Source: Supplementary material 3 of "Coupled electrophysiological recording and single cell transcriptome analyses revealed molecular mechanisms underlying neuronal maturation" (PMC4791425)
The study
The authors differentiate human neurons in culture from embryonic stem cells, induced pluripotent stem cells or fetal neural stem cells, record their electrical activity by whole-cell patch clamp, then take individual recorded cells for RNA sequencing.

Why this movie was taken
It appears to document the manual cell-collection step; the file has no descriptive caption, so this is inferred from the text and frames. According to the methods, a glass pipette with a wider tip, held by a micromanipulator, is attached to the recorded cell and light suction is applied through a syringe. The results section instead calls the collecting pipette the recording electrode. The image is a single grey panel, apparently transmitted light (the rig uses infrared DIC), with no visible fluorescent marker. One pipette enters from the lower left; a second dark, out-of-focus, pipette-like object is at the right, its role not stated. The cell line, frame interval and scale are not given.

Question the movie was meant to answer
What happens to the targeted cell, its processes and its surroundings when the pipette is used on it?

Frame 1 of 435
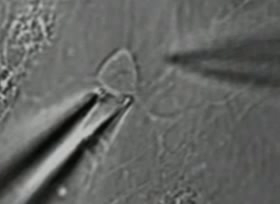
The target is a single human neuron derived from stem cells, whose soma holds the nucleus and most of the cytoplasmic mRNA the authors want to sequence. In a living neuron, a thin, fluid plasma membrane encloses this material, the cortical cytoskeleton supports the membrane, and neurites and adhesion molecules tie the soma to the substrate and to neighbouring cells. Collection by suction pits these against each other: the membrane and cytoskeleton must deform enough to enter the glass, while the neurites and adhesions must stretch, peel or snap.

At this moment the soma still looks intact. It has a smooth, continuous outline, a finely textured interior crossed by one faint darker streak (perhaps a nuclear edge or an organelle-rich zone), and no blebs or swelling, so the membrane has probably not ruptured, although transmitted light cannot prove it. The soma tapers away from the pipette toward a faint line that may be a neurite, and the wide mouth, nearly as broad as the cell, already abuts its base. The flattened base and tapered top could reflect early suction or simply the neuron's natural shape; a single frame cannot separate these. Around it lie faint processes, one running obliquely past the soma's side, a large, flat, rounded outline that is probably another cell and is joined to the mouth region by a thin strand, and granular clumps, perhaps cell clusters or debris, all potential anchors or bystanders when the neuron is pulled.

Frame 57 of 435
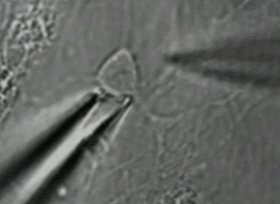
The neuron holds its shape against the pipette: its tapered outline, flattened base and attachment site are unchanged, so no net movement of the soma into the glass is visible yet. That steadiness argues against suction already drawing the cell in progressively. The flattened base is more likely the neuron's resting shape or a stable dent from contact, though weak suction balanced by the membrane, cortex and adhesions would look the same. In micropipette aspiration of other cells, a soma flows in only once the pressure exceeds what cortical tension can resist.

The neuron also shows no blebbing, swelling or loss of cytoplasmic texture, which fits a still-intact membrane that has probably kept its RNA inside. The neighbouring flat cell and faint processes stay in place, so no pull is visibly reaching them through shared contacts. The wedge inside the pipette mouth was there from the start, and its faint contrast changes are too small to count as entering cytoplasm.

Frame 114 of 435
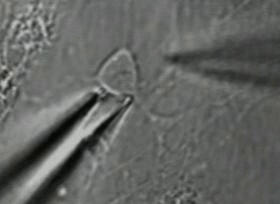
The neuron still does not yield. Its apex and base keep their places, and no tongue of membrane or cytoplasm is visible inside the glass. The one change comes late in the interval, when the pipette rim slips forward by a few per cent of the soma's length, so the operator may be starting to press the glass more closely against the cell.

This longer hold slightly strengthens the view that little net suction is acting. In aspiration of leukocytes, the cell flows continuously once the resistance of cortical tension is overcome (PMC10225623). No such inward flow of the soma's outline appears here, although the unknown frame interval limits how much that means, and suction too weak to overcome the cortex and adhesions remains possible. The membrane may be sealed to the glass, but transmitted light cannot show how tightly.

The soma neither swells nor shrinks, giving no sign of gross leakage, and the neighbouring flat cell and processes remain unstrained.

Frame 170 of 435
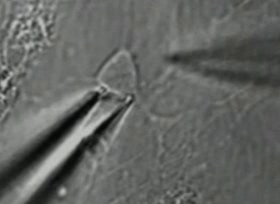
The neuron is beginning to give way, though very slightly. The dark streak inside the soma drifts toward the pipette mouth by about 6% of the soma's length, and late in the interval the apex starts to settle the same way, while the soma's side outline barely changes. Over the same frames the rim creeps a little farther into the base, shortening the exposed soma by a few per cent. A push alone would be expected to press the contents away from the mouth; their drift toward it therefore suggests that weak suction is already acting. A slow tilt or focus change within the soma could imitate part of this.

In cells under aspiration, creep of this kind fits a viscoelastic cytoplasm and cortex yielding slowly to a small load. No tongue of membrane or cytoplasm is visible in the glass, so most of the contents, probably including the RNA, remain in place. The neighbouring flat cell and nearby processes keep their positions, so no pulling force is visibly spreading through the culture.

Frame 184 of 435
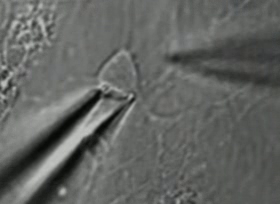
The push into the neuron now dominates its slow inward creep. The pipette mouth edges farther into its base in small steps through this interval, by about 6% of the soma's length, while the tapered far end and the faint line beyond it stay put. The soma's visible length between mouth and apex therefore shortens a little, as expected if its soft base deforms locally while adhesions hold the rest in place. The rim could instead be sliding over part of the cell, which a single focal plane cannot exclude.

The operator is probably pressing the rim closer to the membrane, which would improve the contact so that later suction acts on the cell rather than drawing in bath fluid. The membrane shows no visible tear or bleb, and no material travels up the glass; the wedge inside the mouth simply shifts with the pipette. The neighbouring flat cell keeps its position, so the push remains local.

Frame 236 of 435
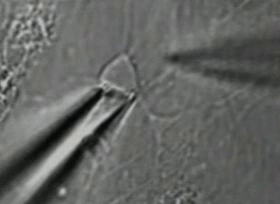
The neuron is yielding to suction, slowly at first and then faster. The rim finishes its advance early in the interval and then stands still, yet the apex keeps creeping toward it and the dark streak inside the soma drifts the same way by more than a tenth of the soma's length. In the last few frames the apex drops several times faster, the soma narrows, and mottled texture appears just inside the mouth, probably the first membrane and cytoplasm entering. With the glass stationary, this is the cell travelling toward the mouth, unlike the earlier push.

This gradual, accelerating course fits creep of a viscoelastic cell under sustained or slowly rising suction, with the cortex and adhesions weakening or being overcome near the end; a late increase in suction by the operator could produce the final step. The faint line beyond the apex now reaches down to the displaced tip, as a tethered neurite being drawn along would. The soma's outline remains continuous, without blebs or obvious spillage, though a small membrane opening inside the glass would be hidden. The flat neighbour also begins to shift toward the mouth, by about 3% of the soma's length, while distant cells stay still, so some pull is probably reaching it through the strand between them.

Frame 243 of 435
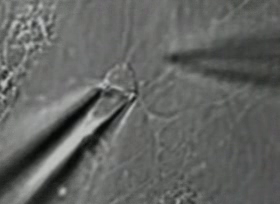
The neuron is now flowing into the pipette. A grey, textured tongue with a distinct leading edge lengthens inside the glass while the soma outside shrinks and its apex retreats toward an almost stationary rim. This simultaneous gain and loss confirms the earlier suspicion that cell material was entering. The sharp front suggests that the material is still cohesive and probably membrane-bound, rather than cytoplasm dispersing into the pipette solution, though a small tear would be invisible.

Partway through, bright specks appear in the remaining soma and its apex turns from smooth to beaded. The membrane and cortex are probably buckling as volume leaves faster than they can follow; organelles crowding together or shifting into focus could look similar. The process at the apex stays attached and reaches down to the retreating tip, so it is probably being stretched or dragged.

The pull now spreads clearly beyond the neuron. The flat neighbour's edge has been drawn toward the mouth by about 5% of the soma's length since the push ended, the strands below it by less, and distant cells not at all. A force that fades with distance fits transmission through the strand between mouth and neighbour, or through shared adhesions.

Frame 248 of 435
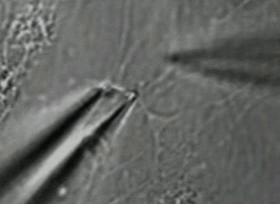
The neuron's soma has now gone into the pipette almost entirely. It first sinks modestly, its apex following and its remaining dome turning faint and beaded, and then in the last step the dome disappears past the rim as the textured tongue makes its largest advance up the glass. Failing adhesions, a collapsing dome that no longer resists entry, or a stronger pull on the syringe could each explain the quick finish. The fading, broken outline makes a loss of membrane integrity at this stage more likely than before.

The nucleus and most of the RNA have probably entered, although no nucleus can be distinguished. The tongue's front is now more tapered and less crisp, so the material may be stretching or its membrane tearing; motion blur is also possible.

The apical process remains outside, its lower end running to just above the mouth. It has been drawn down with the soma, but whether it is still joined or has snapped at the rim is unclear. The flat neighbour reaches its greatest displacement, about 6-7% of the original soma's length toward the mouth, so the culture around the neuron is under most strain just as the last of the soma goes in.

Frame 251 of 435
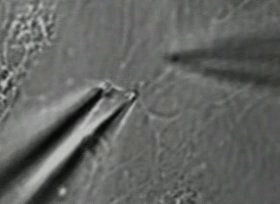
The captured neuron has left the part of the pipette that can be seen, and the cells it was pulling on spring back. The grey tongue that filled the mouth is suddenly gone, and the inside of the glass looks as it did before any of the cell entered, apart from small specks at the rim. The soma has most likely shot up the shaft, out of view or out of focus, once nothing outside held it; rupture and dispersal into the pipette solution would also leave no tongue. Nothing is seen spilling back into the bath.

In the same step the apical process loses its connection. Its lower stretch disappears, leaving a gap above the mouth, and a small bright bead marks its new end, which has begun to draw back. The neurite most likely snapped under tension, with the bead being membrane and cytoplasm at the broken end, though part of the missing stretch may have been pulled into the glass.

The flat neighbour recoils at once, recovering nearly half of its displacement. Suction flow through a cleared mouth would be expected to pull harder, not less, so the neighbour was probably being pulled by a mechanical link to the neuron, which has now broken or slackened.

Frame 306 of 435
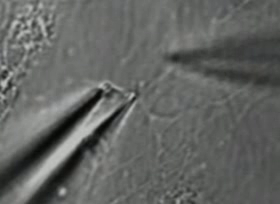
The severed process and the strained neighbour are relaxing now that the neuron no longer pulls on them. The process's beaded end keeps drawing away from the mouth, quickly at first and then ever more slowly, covering about a tenth of the former soma's length before it stops. The flat neighbour slides back over much the same frames and ends close to where it stood before the neuron entered the glass. A fast first recoil followed by a slow, decelerating return is the signature of viscoelastic material: stored elastic strain is released at once, while the cytoskeleton and adhesions drag on the remainder. It also suggests that the neighbour was stretched reversibly rather than torn loose.

The bead at the process's end becomes fainter as it retracts, perhaps as membrane and cytoplasm redistribute, although a slight focus change is possible.

The pipette stays in place, but no cell body can be recognised inside its mouth. The glass keeps the appearance it had before entry, and nothing spills back, so the collected material is either farther up the shaft or dispersed in the solution. The movie cannot tell which.

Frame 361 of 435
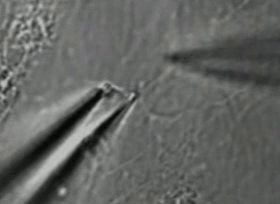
The culture has reached mechanical rest. The severed process's end no longer retracts and the flat neighbour has stopped sliding back, so the elastic and viscous strain left by the pull has been spent, and remaining adhesions now hold both in place. The process is shorter than before the break, whereas the neighbour has returned almost fully, which fits a cut fibre on one side and an intact, stretched cell on the other.

No part of the neuron comes back into the mouth of the pipette or out into the bath. The glass still looks as it did before the cell entered, so the collected material is not resting in the visible opening and must be higher up the shaft or dispersed. Its integrity cannot be judged from here.

Neighbouring cells show no swelling, blebbing or delayed collapse, although slower degeneration of severed neurites would not necessarily show yet.

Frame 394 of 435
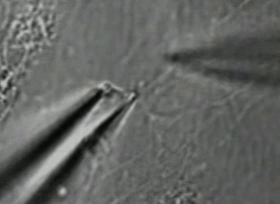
The culture does not visibly change. The severed process's end, the flat neighbour and the surrounding strands hold their positions, with no new retraction or beading, so the disturbance stays limited to the collected neuron, its broken process and the brief, recovered strain on its neighbour.

The pipette is held at the emptied site, and nothing moves into or out of its mouth. Since no cell body can be seen there, this steady view says nothing about the state of the collected material. In cells generally, RNA can degrade without any visible sign once the membrane is torn and RNases gain access, so the wait before transfer may matter to the sample even though the image looks calm.

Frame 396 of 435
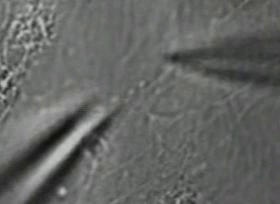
The operator abruptly withdraws the pipette and apparently lifts it out of focus, probably carrying whatever was collected of the neuron away from the culture. The retreat happens between one image and the next, with interlaced streaks at the tip suggesting that it is still moving. Since no cell body was resolved in the mouth beforehand, its retention inside the glass is an inference.

The vacated site holds no recognisable soma, which supports near-complete removal of the cell body. A short row of bright beads now continues the oblique process beside the soma toward the former mouth. The outermost bead was there, faintly, from the start and became brighter as the soma was drawn in; those closer to the mouth are newly exposed or newly deposited. They do not line up with the severed apical process, whose end lies well apart. They are probably fragments or swellings of the oblique neurite, or membrane left on the substrate, though material shed from the rim is possible. The flat neighbour stays put, so withdrawal does not visibly drag it.

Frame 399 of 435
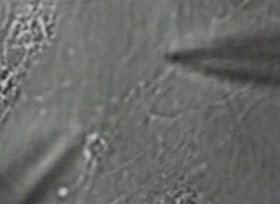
The neuron's soma, if still held in the glass, is travelling farther from the culture: the pipette retreats again and blurs as it lifts out of the focal plane. Its contents cannot be resolved, so the transfer itself remains unconfirmed.

The vacated site shows only faint specks and no soma, which strengthens the case that the cell body came away almost whole. The beads in line with the oblique process keep their positions as the glass leaves, so they are probably fragments adhering to the substrate rather than strands still tied to the captured cell.

A granular, bright-rimmed cluster with a process-like strand now stands clear beside the retreating glass. Its outer edge and strand were already visible there, so the pipette most likely uncovered it rather than expelled it. It could be a small degenerating cell or debris; any injury from contact with the glass cannot be judged. The flat neighbour remains in place.

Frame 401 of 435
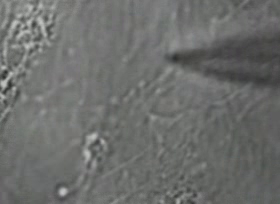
The pipette has now left the field, most likely carrying the neuron's soma with it for RNA sequencing. Its departure between one image and the next is faster than this sampling can follow. Because no cell body could be made out in the glass beforehand, recovery of the cell remains inferred.

The culture left behind shows the damage more fully. No soma, collapsed cell body or obvious spill of cytoplasm appears at the vacated site, only faint specks and lines on the substrate. This further supports near-complete removal, though soluble contents could have diffused away unseen. The beads in line with the oblique process stay where they were after the glass has gone, which strengthens the view that they are neurite or membrane remnants held by adhesion.

The granular cluster, its strand and the nearby bright round body also keep their positions, so none was visibly tethered to the departing pipette. The flat neighbour remains in place, with no new retraction.

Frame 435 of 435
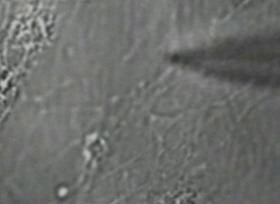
The culture has settled into a stable state after losing the neuron. The beads in line with the oblique process keep the same spacing, neither drifting away nor drawing together. This supports their being neurite or membrane remnants stuck to the substrate; a strand still under tension would be expected to recoil. The middle bead loses about a quarter of its contrast while those on either side hold theirs, so it may be flattening or dispersing, although a local focus change would look the same.

The flat neighbour keeps its outline, and the nearby processes, granular cluster and bright round body stay in place with no clear new retraction, swelling or blebbing. The brief shift of the remaining dark, pipette-like object does not visibly drag any cell.

Overall, the movie supports removal of nearly the whole soma by suction, with the apical process torn off and the flat neighbour stretched only briefly and reversibly. It cannot show whether the soma's RNA survived the transfer. In other neurons, severed neurites can take hours or longer to degenerate, so this short calm does not mean the stump will survive.

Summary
A neuron's soma resists suction through its membrane, cortical cytoskeleton and adhesions, while neurites tether it to the culture. Here the outline barely changed until about frame 150. The pipette rim crept into the base from about frame 106 to 195, advancing by roughly a sixth of the soma's length. Meanwhile the soma's contents, and later its apex, drifted slowly toward the mouth. From about frame 232 the drift accelerated, and by frame 248 almost all of the soma had entered the glass as a textured, cohesive tongue. By frame 251 three things had changed in one image step: the tongue vanished from the visible pipette, the apical process probably snapped, and the flat neighbour, which had been pulled toward the mouth, began to recoil. The process's end and the neighbour then relaxed until about frame 300. The pipette withdrew from frame 396 and was gone by frame 401. The site held no soma, only beads and faint strands. The file repeats images, with about 180 distinct ones in 435 frames, and the real interval is unknown, so durations and speeds cannot be given.

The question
The movie answers this partly. It clearly shows the soma leaving: whole at frames 1 and 184, entering the pipette at 236–248, and absent from its site at 435. The apical process probably broke by frame 251, though part of its missing stretch could have been pulled inside. The surroundings were not untouched: the flat neighbour was drawn toward the mouth by about 6–7% of the soma's length and then returned, without obvious damage. The movie does not show whether the membrane tore, whether the RNA survived, or where the cell went after frame 250. From frame 251 the mouth looks as it did before entry, so the cell was either sucked farther up the shaft or dispersed.

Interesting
1. The soma crept before it flowed. Its contents moved about 10% of the soma's length toward the mouth between frames 57 and 184, and as much again by 228, before the rapid entry. Sustained weak suction on a viscoelastic cell fits, as does suction raised by the operator. Confidence is high in the sequence, low in the cause. Recording pressure, with and without actin disruption, would separate them.

2. The flat neighbour and the severed process recoil together: a quick jump at frame 251, then a slow return that levels off by about frame 300. Displacement fades with distance, and a strand joins the neighbour to the mouth region, so the pull was probably mechanical. Confidence is high in the movement, moderate in the link. Cutting the strand first, or traction-force imaging, would test it.

3. Beads line the oblique side process rather than the severed apical one. The outermost is faintly visible from the start and brightens as the soma enters; the others appear only when the glass leaves. Tension may have beaded this neurite, or the glass may have uncovered existing beads. Confidence is moderate in the alignment, low in the cause. A membrane dye during collection would test this.

